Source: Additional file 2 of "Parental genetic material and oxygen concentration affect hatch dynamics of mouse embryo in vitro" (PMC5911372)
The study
The authors culture mouse preimplantation embryos (B6C3F1 parents), either fertilized by natural mating or made parthenogenetically by chemical activation of unfertilized oocytes, in 5% or 20% oxygen. They study how embryos leave the zona pellucida, the glycoprotein outer shell, and whether parental genetic material, oxygen and the integrity of the shell matter.

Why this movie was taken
It is the live record of the fertilized group, for comparison with parthenogenetic embryos filmed separately. Un-hatched blastocysts, four per 2 µl drop of HEPES-buffered KSOM under oil, were kept at 37 °C in a glass-bottom dish on a Zeiss inverted microscope. The view is a single transmitted-light panel with no fluorescent marker described; the frames are very dark. The related still images are of embryos cultured in 20% oxygen; the gas during filming is not stated. No clock or scale bar is visible, and the frame interval and exact start time are not given.

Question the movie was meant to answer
How do fertilized embryos and their zona pellucida change over time during late culture, and how does any exit from the shell proceed?

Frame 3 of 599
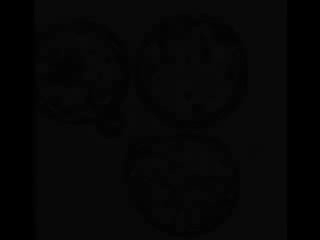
Each embryo is a blastocyst: an outer epithelium, the trophectoderm, surrounds a fluid-filled blastocoel and an inner cell mass, all inside the glycoprotein zona pellucida. From other work, trophectoderm Na⁺/K⁺-ATPase drives ions inward, water follows through aquaporins, and tight junctions hold the fluid in, so the cavity swells and presses the cells against the zona. Trophectoderm proteases are thought to weaken the shell, and cavities often collapse and refill. The film asks how shell and embryo change together in fertilized embryos, and whether exit comes by stretching, local rupture, cells squeezing through a gap, or a mixture.

Three embryos are in view, at different states. The one at upper right looks well expanded, with a broad clear interior and its cells pressed into a rim. The lower one has cellular texture across much of its interior, so its cavity is probably smaller, partly collapsed or seen through overlying cells. The left embryo holds a dense mass, perhaps its inner cell mass, and a small dark knob sits outside its outline, facing the gap between its neighbours. That knob may be trophectoderm already herniating through a small zona opening, but compression hides the shell there, so attached debris or an extruded cell remains possible.

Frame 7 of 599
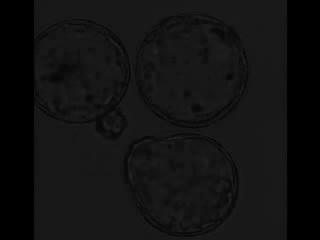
The embryos hold steady over this interval; the recording's brightening now makes the shell readable rather than showing a biological change. All three blastocysts are large, and a thin double contour, probably the stretched zona, lies close against the cells with almost no perivitelline gap, as expected if fluid pressure in the blastocoel is loading the shell.

The left embryo's knob resolves into a rounded, bright-centred body seated against the outside of a contour that seems to run on past it. This favours a cell or small trophectoderm bleb pushed through a narrow zona opening over amorphous debris, although no neck is visible and an extruded cell is still possible.

The lower embryo is not simply round, as it first appeared: it carries a broad shoulder, set off by a shallow notch and bounded by a thicker edge. Trophectoderm may be bulging there through a wider breach, or a locally weakened zona may be yielding. The upper-right embryo remains well expanded, with no clear exit site.

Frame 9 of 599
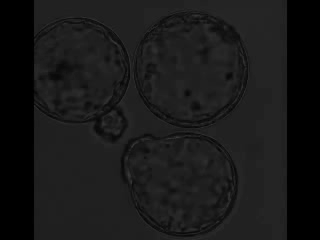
The blastocysts are essentially in a holding state: none measurably swells, collapses or advances out of its shell over these two frames, so whatever pressure the blastocoels exert is being held by zona and trophectoderm together. The finer detail now visible probably reflects the recording sharpening.

In the left embryo, the wall beside the knob is a thickened, textured band between inner and outer contours, with a small rounded profile at the knob's base. Trophectoderm cells may be gathered there at a narrow opening, strengthening the herniation reading, but the zona contour still seems to cross the base, so continuity is unproven.

The lower embryo's shoulder has a thick, dark edge resembling the knob's and unlike the thin double contour elsewhere; that edge ends near the notch and again on the opposite flank. This suggests trophectoderm bulging bare through a wide gap, more than intact zona yielding.

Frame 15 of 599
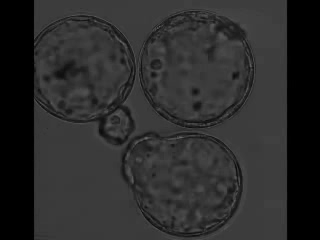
The three blastocysts stay inflated and show no clear advance of hatching, so pressure and restraint still look roughly balanced; any swelling is too slight to separate from drift and the brightening recording.

The left embryo and its knob shift together, keeping the same contact point and nearly the same size, which argues for a firm attachment over loose debris. The knob now shows a thick boundary around a clear interior holding a small ring, possibly a nucleus or vacuole, so it is probably cellular: a trophectoderm bleb or a trapped extruded cell. Its neck remains unresolved.

The upper-right embryo, which I described as having no exit site, carries a dark, irregular patch on its rim that hides the double contour and seems to reach slightly beyond it. Trophectoderm may be crowding at, or starting through, a local zona defect there, though adherent debris remains possible. The lower embryo's shoulder keeps its notch and bare-looking edge without obvious enlargement.

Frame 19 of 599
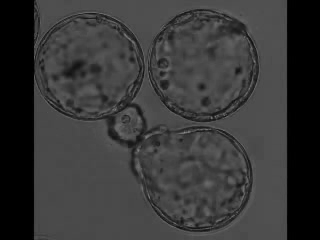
The left embryo's knob is probably swelling slowly while its parent blastocyst keeps its size. It is about a tenth wider, its interior is clearer, and it now touches the lower embryo's shoulder, partly because the embryos have shifted together. Growth at a fixed attachment favours a living trophectoderm bleb being fed with fluid or cytoplasm through a narrow opening. A trapped cell taking up water could look similar, and the neck is still hidden.

The upper-right blastocyst is slightly smaller, by roughly 5% in diameter, and its wall band looks thicker. The shell's outer edge shrinks with the cells, so the likeliest reading is a small loss of blastocoel fluid with elastic recoil of the loaded zona, although a focus change could contribute. Its dark patch now lies mostly within the outline, which weakens my suggestion that trophectoderm was starting through the zona there.

The lower embryo's shoulder persists without clear advance. Most of the change falls at frame 18, because the film shows a new image only about every third frame; the loss is fast on that scale, but its rate within the step is unknown.

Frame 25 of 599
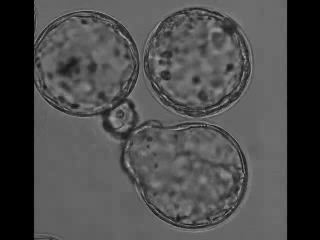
The upper-right blastocyst is partly collapsing: fluid is leaving its blastocoel faster than ion pumping replaces it. Its trophectoderm draws inward and thickens, opening a narrow perivitelline crescent, while the zona stays behind as a thin, smooth shell of nearly the same size as at frame 19. The zona had already recoiled by about 5% as the first fluid was lost, and it does not follow the cells further, so its elastic give seems limited and the rest of its size is held without pressure. A brief leak at tight junctions or actomyosin contraction could drive the collapse; neither is visible.

The left embryo's knob first shrinks, acquires a lobed edge and leaves its neighbour's shoulder, then rounds up and partly refills to touch it again. This corrects my steady-swelling reading: the knob pulses, as living trophectoderm would, while its parent keeps its volume.

The lower embryo lengthens by about 5% along the axis of its shoulder, which protrudes further beyond the notch, while its main body keeps its diameter. Trophectoderm is probably advancing through a wide zona breach under cavity pressure, as gradual extrusion rather than sudden rupture.

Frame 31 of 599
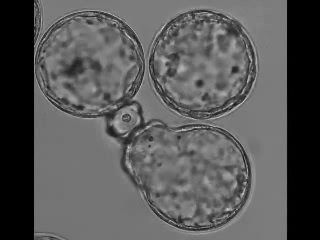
The lower embryo keeps extruding slowly: its shoulder pushes toward the knob while its main body keeps its diameter and follows the group's drift, so the embryo lengthens by another 1–2%. A thin-walled blister beside the notch widens into a clear dome. This is probably a trophectoderm bleb or cell swelling at the breach margin, and fits bare membrane yielding to pressure where the zona gives no support.

The left embryo's knob is now squeezed between its parent and that shoulder, becoming squarer with lobed corners while its inner ring persists. Some of the shape change I took as active pulsing may therefore be passive deformation. A lens-shaped profile also emerges in the parent's wall a short way from the knob, perhaps a trophectoderm cell rounding or thickening inward.

The upper-right embryo's contraction stalls: its zona and cell layer keep similar diameters, so leak and pumping may have rebalanced. Separate dark bodies inside draw into a curved cluster, suggesting cells or inclusions moving with the wall, although focus could contribute.

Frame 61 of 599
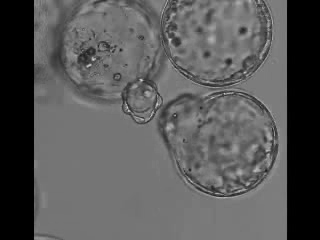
The left embryo's knob is behaving like a small fluid-filled trophectoderm vesicle: it balloons, collapses abruptly into a lobed cluster, then refills more slowly. Its parent shrinks by about 5% during the collapse and recovers as the knob refills, suggesting both lost fluid from a connected cavity, probably through transient junctional leaks or contraction followed by renewed pumping. The parent's zona shrinks and re-expands with its cells, so the shell is still elastic over this small range. With the focus now on it, the knob shows a smooth inner sphere ringed by lens-shaped bulges, probably flattened cells. That makes a single extruded cell unlikely and shows that squeezing by its neighbour was not the main cause of its shape changes, though the neck remains unseen.

The lower embryo's shoulder advances a little further, then recoils sharply before the knob collapses, and its blister flattens; both then partly push out again. Its exit is therefore pulsatile, correcting my steady-extrusion reading.

The upper-right blastocyst slowly gains about 4% in diameter and its perivitelline crescent narrows, so net fluid uptake has resumed without visible breach.

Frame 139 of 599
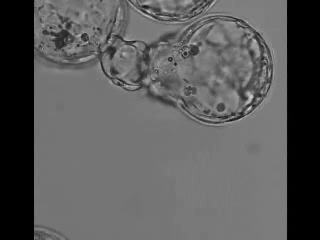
The lower embryo is herniating through a wide breach, but the advance is reversible. Its shoulder grows into a broad lobe, then pulls back, lasting long enough to reveal a waist on both flanks. The zona's double contour follows the rounded main body and appears to end near that waist, strengthening the case for bare trophectoderm beyond a local opening. The shell keeps nearly the same diameter throughout, so fluid and cells are bulging out through a gap rather than stretching the whole zona. During the recoil, cells also withdraw from the zona inside, which points to blastocoel fluid loss, probably from a junctional leak or contraction; the refilling knob pressing on the lobe may contribute.

The left embryo's knob repeats its cycle, collapsing abruptly to a small cluster and then refilling to about a fifth wider than before. Ion pumping probably drives this recovery and gradual net growth.

The upper-right embryo, now mostly out of view, briefly withdraws from its zona and partly re-expands, still without visible breach.

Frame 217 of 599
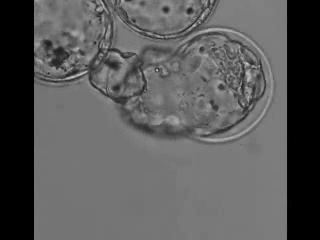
The lower embryo has moved from reversible herniation to net exit. Its lobe first inflates, roughly doubling in length, while the waist widens by about a third; only later does the opposite end peel from the zona, leaving an empty crescent. Unlike the earlier recoil, the lobe stays large as the rear withdraws, so the blastocyst is probably sliding through the breach more than simply collapsing, though some contraction may help. The clear interior runs continuously through the waist, consistent with shared blastocoel pressure pushing trophectoderm outward. A wider waist suggests the opening is tearing or yielding, while the remaining shell keeps nearly its diameter. The textured cluster at the trailing end may be inner cell mass, which would then be leaving last.

The left embryo's knob keeps shrinking and refilling without lasting gain, suggesting that its narrow exit still confines it. The upper-right blastocyst refills its zona, with cells back against the shell and no visible breach.

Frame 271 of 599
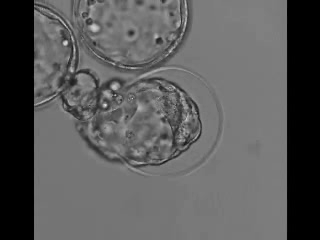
The lower embryo is losing blastocoel fluid, so exit has stalled. After frame 217 its rear first refilled the empty crescent while the lobe stayed large; then, late in the interval, the cavity deflated quickly. Both lobe and rear shrank, leaving a wide perivitelline space inside a zona of nearly unchanged diameter. My frame 217 reading of net exit was therefore too strong, since that rear withdrawal reversed. Junctional leakage or actomyosin contraction probably drives the collapse, and the open shell no longer shapes the embryo's rear. The trailing textured cluster has a sharp border against the cavity, strengthening its identity as inner cell mass, opposite the breach.

The left embryo's knob collapses abruptly to a few small rounded profiles, then refills gradually, remaining smaller than before. While collapsed, dark and rounded bodies appear to straddle the zona at its base, the best evidence yet of a narrow cellular neck. The upper-right blastocyst remains expanded, without visible breach.

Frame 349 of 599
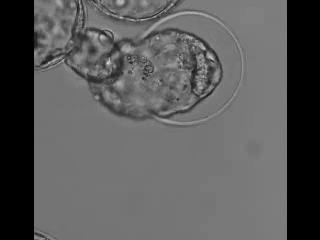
The lower embryo completes a deep collapse and then slowly re-expands, so the leak was temporary and its trophectoderm has probably resealed and resumed pumping. At its smallest, its outline becomes scalloped, as cells bulge individually once fluid tension is lost, and its rear gap nearly doubles. Refilling smooths the outline, closes about half of that gap, back to its width at frame 271, and spreads the inner cell mass into a compact plate at the trailing end. The waist and the zona's diameter end nearly unchanged: this cycle recovered only part of the volume held before the collapse, without a clear gain in exit, and the opening did not widen measurably.

The left embryo's knob collapses at about the same time, perhaps coincidentally or through contact, then refills roughly a third wider than at frame 271, with a thin-walled bleb on its surface. Its base is broader and the parent's zona appears to end at its edge, strengthening the case for herniation. This weakens my frame 217 view that a narrow exit still confines it. The upper-right embryo's visible wall shows no breach.

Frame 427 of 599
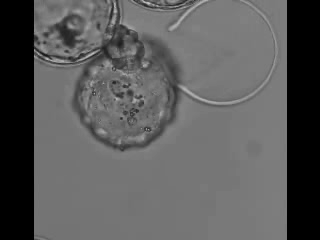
The lower embryo has hatched: its whole body left through the single wide breach, and the empty zona remains as an open, C-shaped shell. The exit is two-phase. Its outer lobe first broadens slowly while the rear, still carrying the inner cell mass, stays inside. Between frames 399 and 405 the rear then retreats from the far side of the shell by more than a third of the shell's diameter, and its last bulge clears the mouth more slowly, over about twenty further frames, as the embryo rounds up. Blastocoel pressure probably supplied the slow push. Once most of the volume lay outside, epithelial tension may have pulled the remainder through. The inner cell mass end was the last part seen inside, supporting my frame 217 guess, but it is now out of focus or turned away.

The shell keeps nearly its diameter and has blunt free edges, indicating local opening rather than general dissolution. Its visible mouth is narrower than the former waist, so the rim may have recoiled, unless the embryo hides one edge.

The left embryo's knob collapses, refills, then becomes lobed again, still attached and unhatched.

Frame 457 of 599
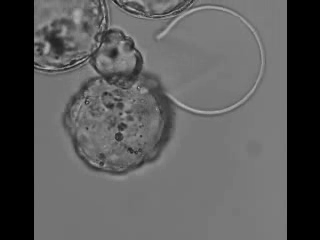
The hatched blastocyst stays inflated without its zona, so its trophectoderm alone now holds the blastocoel fluid. Its outline is gently scalloped, as expected when individual cells bulge without a smooth shell over them. Diameter changes only slightly, and no new collapse is evident. The inner cell mass is still not clearly identifiable.

The empty zona stays within a few percent of its width when occupied and keeps its open mouth, although nothing presses on it now. Its elastic recoil was therefore small, so any larger stretch was probably permanent, and the breach does not close, which supports local opening over general dissolution.

The left embryo's knob refills to about a third wider, partly deflates within a few frames, then recovers most of that loss almost as quickly. Refilling is thus not always slow, as I implied earlier; fluid from the parent probably helps, beyond local ion pumping. The hatched neighbour moves away as the knob swells and partly returns as it shrinks, so the knob probably pushes it, perhaps with some adhesion. The left embryo gains no clear exit.

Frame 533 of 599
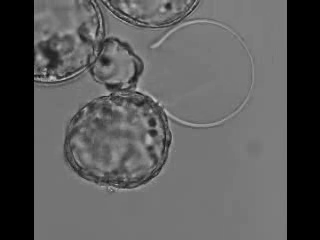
The hatched blastocyst still breathes without its zona: it widens by several percent, loses roughly a tenth of its diameter in one quick contraction near frame 500, then regains rather less than half of that loss, slowly, by the end. The trophectoderm therefore seems to generate these cycles itself, probably by brief junctional leakage or actomyosin contraction followed by renewed pumping, and needs no shell to trigger them. By the end its wall is a thin, fairly smooth band, so the scalloping I attributed to losing the zona at frame 457 is not a fixed result; focus may exaggerate the difference. Dark inclusions shift from the face toward one flank, suggesting the freed embryo rolls, although focal change contributes.

The left embryo's knob collapses to a small lobed cluster, stays small, then refills to about its former size. A rounded profile now lies just inside the zona at its base, supporting a cellular neck, but hatching has not clearly advanced. The empty zona keeps its diameter and open mouth, and the upper-right blastocyst's visible shell remains intact.

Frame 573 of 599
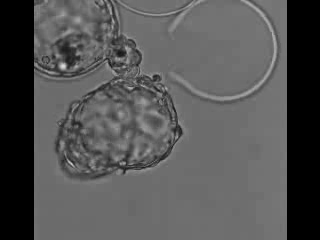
The hatched blastocyst is no longer a simple sphere. From about frame 535 a lobe emerges on one flank, at first blurred, and becomes a thick, cell-rich mass behind a curved cavity border. This may be the inner cell mass rolling back into side view, or overlapping trophectoderm; a focus change accompanies its sharpening. Small rounded bodies on its rim are probably blebs or extruded cells. By the end its flanks flatten while the lobe stands out, suggesting a mild contraction.

The left embryo's knob collapses quickly, refills over about twenty frames, then collapses again. The parent's zona meets its base at a sharp angle, favouring herniation through an opening, without net exit.

The upper-right embryo's cells abruptly withdraw from the visible part of their zona and do not return. Only a thin strip of that shell is in view, about an eighth of its diameter, so a moderate collapse like those seen in its neighbour would be enough; hatching out of view is also possible.

The empty shell shifts clear, exposing both free edges: its mouth spans roughly two-fifths of its diameter. The blastocyst probably deformed strongly to get through, although some recoil of the rim remains possible.

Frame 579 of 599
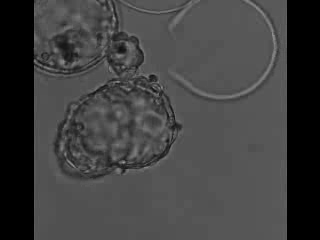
The left embryo's knob is in the early, slow part of a refill: its outer edge moves out slightly and a clearer central space opens, still ringed by lobed cells, so fluid is probably re-entering before the trophectoderm is taut enough to smooth out. Its lower end narrows to a point where it meets the hatched blastocyst, with small clear blebs at the contact, which may mean the two epithelia adhere, although settling of a slack vesicle is possible. A dark profile becomes clearer just inside the parent's zona at the base, fitting a cellular neck, but a small focus shift contributes.

The hatched blastocyst keeps nearly its size and lopsided shape, neither clearly collapsing further nor refilling. Its cell-rich lobe persists behind a curved border and a notch, making a momentary overlap less likely, though inner cell mass remains unproven. The open zona is unchanged, and no cells return to the visible part of the upper-right embryo's shell.

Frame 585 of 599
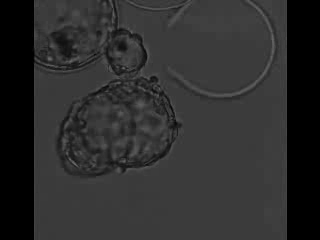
The left embryo's knob moves from slack to taut as fluid keeps entering it. It widens by roughly a tenth, steadily and without a sudden jump, and its free side changes from lobed to a smooth arc, while a few rounded cells still stand out at the top. As the cavity fills, the trophectoderm is probably being stretched and flattened, with renewed ion pumping or fluid from the parent as possible sources. The parent is too cropped to show whether it gives up volume.

The knob's lower point becomes blunter as it fills, so the taper I noted at frame 579 was probably partly slackness; small blebs and faint material still bridge to the hatched blastocyst, leaving some adhesion possible.

The hatched blastocyst keeps its lobe and notch. The lobe's outer flank draws in by about 3% of the embryo's width, perhaps slight contraction, though its edge is out of focus. The empty zona's mouth is unchanged.

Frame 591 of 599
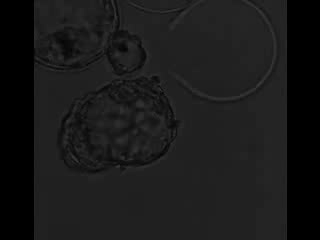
The left embryo's knob reaches the peak of its refill and then starts to shrink. It stays round and taut, with only slight further gain through frame 590, then becomes nearly a tenth narrower and more angular in the last image. Its edges are still readable although the recording is fading, so this is probably a real loss of fluid, by a leak or the start of a contraction, but far short of a collapse. The parent's zona and cells keep their position, with no further exit.

The hatched blastocyst keeps its overall width, while its cell-rich lobe draws in slightly and the notch beside it becomes shallower. Mild trophectoderm contraction or a small roll could explain this, although a focus or detail change contributes. The lobe's persistence still does not prove that it is inner cell mass.

The empty zona and the upper-right shell drift together by a few percent of a shell diameter, perhaps in contact. The empty zona's mouth neither closes nor widens, as expected of a permanently stretched, locally opened shell.

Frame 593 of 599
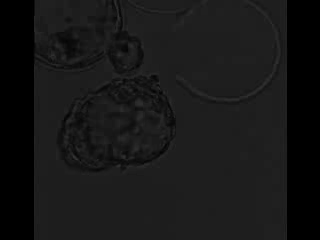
The left embryo's knob keeps deflating. It loses roughly another tenth of its width over two frames, mostly in the first, far faster than it filled. Its free side draws toward the parent and turns from a smooth arc into a squarer outline with a small lobe at the top, as expected when trophectoderm loses fluid tension. The base stays attached at the zona. A junctional leak or actomyosin contraction probably drives this. The parent's visible wall above the knob moves slightly outward, which could mean fluid returning to its cavity, but the nearby empty shells shift the same way, so drift or rotation is as likely.

The hatched blastocyst keeps its size, lobe and notch, which suggests that the knob deflates independently. The empty zona's mouth shows no clear change, although fading hides its upper edge.

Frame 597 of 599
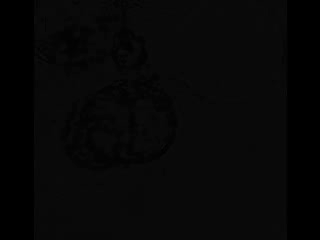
The left embryo's knob has not gone on to collapse: after its quick loss at frame 593 it keeps nearly the same width and squarish, slightly lobed outline, still around a clear centre and still at the same base. I read that loss as the start of a contraction, but it now looks like a partial deflation that has paused, perhaps because the leak resealed or contraction relaxed early. The knob's earlier collapses ended in a small cell cluster, which is not seen here.

The hatched blastocyst keeps its overall width to within a few percent, so its trophectoderm is still holding blastocoel fluid. Its lobe also persists, but the apparent split between outer flank and inner cavity border, and the dark band across the interior, cannot be trusted as the recording fades out.

The fading also hides most of both zonae, so their apparent disappearance is not dissolution. The left embryo shows no evidence of hatching, and the upper-right embryo's fate stays unresolved.

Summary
A mouse blastocyst is a fluid-filled epithelium inside a glycoprotein shell; trophectoderm pumping probably inflates it, while leaks or contraction deflate it. By frame 25 the lower embryo already bulged through a local gap in its zona. Its lobe advanced and recoiled (frames 31–139), enlarged as the waist widened (to 217), then shrank in a deep collapse (from about 260 to 300) and partly refilled (by 349). Between 349 and 399 the lobe broadened slowly; most of the rear then withdrew between 399 and 405 and its last bulge cleared the mouth by 427, leaving an open shell of nearly unchanged diameter. The freed embryo contracted by about a tenth and recovered less than half of that by 533, and was lopsided by 573.

The left embryo kept a small, probably herniated trophectoderm vesicle that repeatedly collapsed and refilled without net exit through 597. The upper-right blastocyst contracted and re-expanded inside its shell; its cells withdrew from the thin strip still in view between 533 and 573, with an unresolved outcome. Fading hides detail at both ends. The real frame interval is unknown, and new images mostly appear only about every third frame, so the fastest steps cannot be timed.

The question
The movie answers this partly. It clearly shows one fertilized embryo leaving through a single local opening, by pulsatile herniation and then rapid final exit (frames 25, 139, 217, 271, 349 and 427). Occupied shells recoiled by only about 5% when their embryos lost fluid (frames 18 and 39). The emptied zona neither dissolves nor measurably reseals: at 573 it is a C-shaped shell whose mouth spans about two-fifths of its diameter. The left embryo's probable herniation stays incomplete, so an outgrowth does not guarantee hatching during filming.

The movie does not show how either opening first formed, since both outgrowths were present early, and it cannot separate protease action from pressure. With one complete exit, it gives no hatching rate and no test of oxygen level. The authors' companion films of parthenogenetic embryos offer only an anecdotal contrast: one blastocyst expands inside its shell and then leaves by a broad front, and another carries a knob at a drilled hole yet breaks out elsewhere.

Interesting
1. The left embryo's vesicle cycles repeatedly, and its parent shrank by about 5% during one collapse (31–61). The two may share fluid through a narrow neck, whose width could limit exit. In other mouse embryos hatching through small openings, the outside part collapsed in nearly 85% of cases and was proposed to receive fluid from the inside part (PMC5383253). Confidence is moderate for herniation and low for coupling. Fluorescent dextran injected into the blastocoel, 3D imaging and laser-widening of the opening would test this.

2. The probable inner cell mass lay opposite the breach and was the last part seen inside (271–427). Embryo polarity may bias where the zona opens or which end leaves first, but this embryo is not typical: in another mouse series about 82% hatched near or beside the inner cell mass and about 16% opposite it (PMC11839805). Confidence is moderate for this embryo and low as a rule. Nanog and CDX2 reporters, with the exit site scored in many embryos, would test it.

3. The hatched blastocyst lost about a tenth of its diameter quickly and regained less than half of that, slowly (457–533). Contraction therefore does not require a surrounding zona. Confidence is fairly high for the contraction and low for its cause. Myosin imaging, junction-permeability tracers, and blebbistatin or ouabain could separate contraction, leakage and pumping.

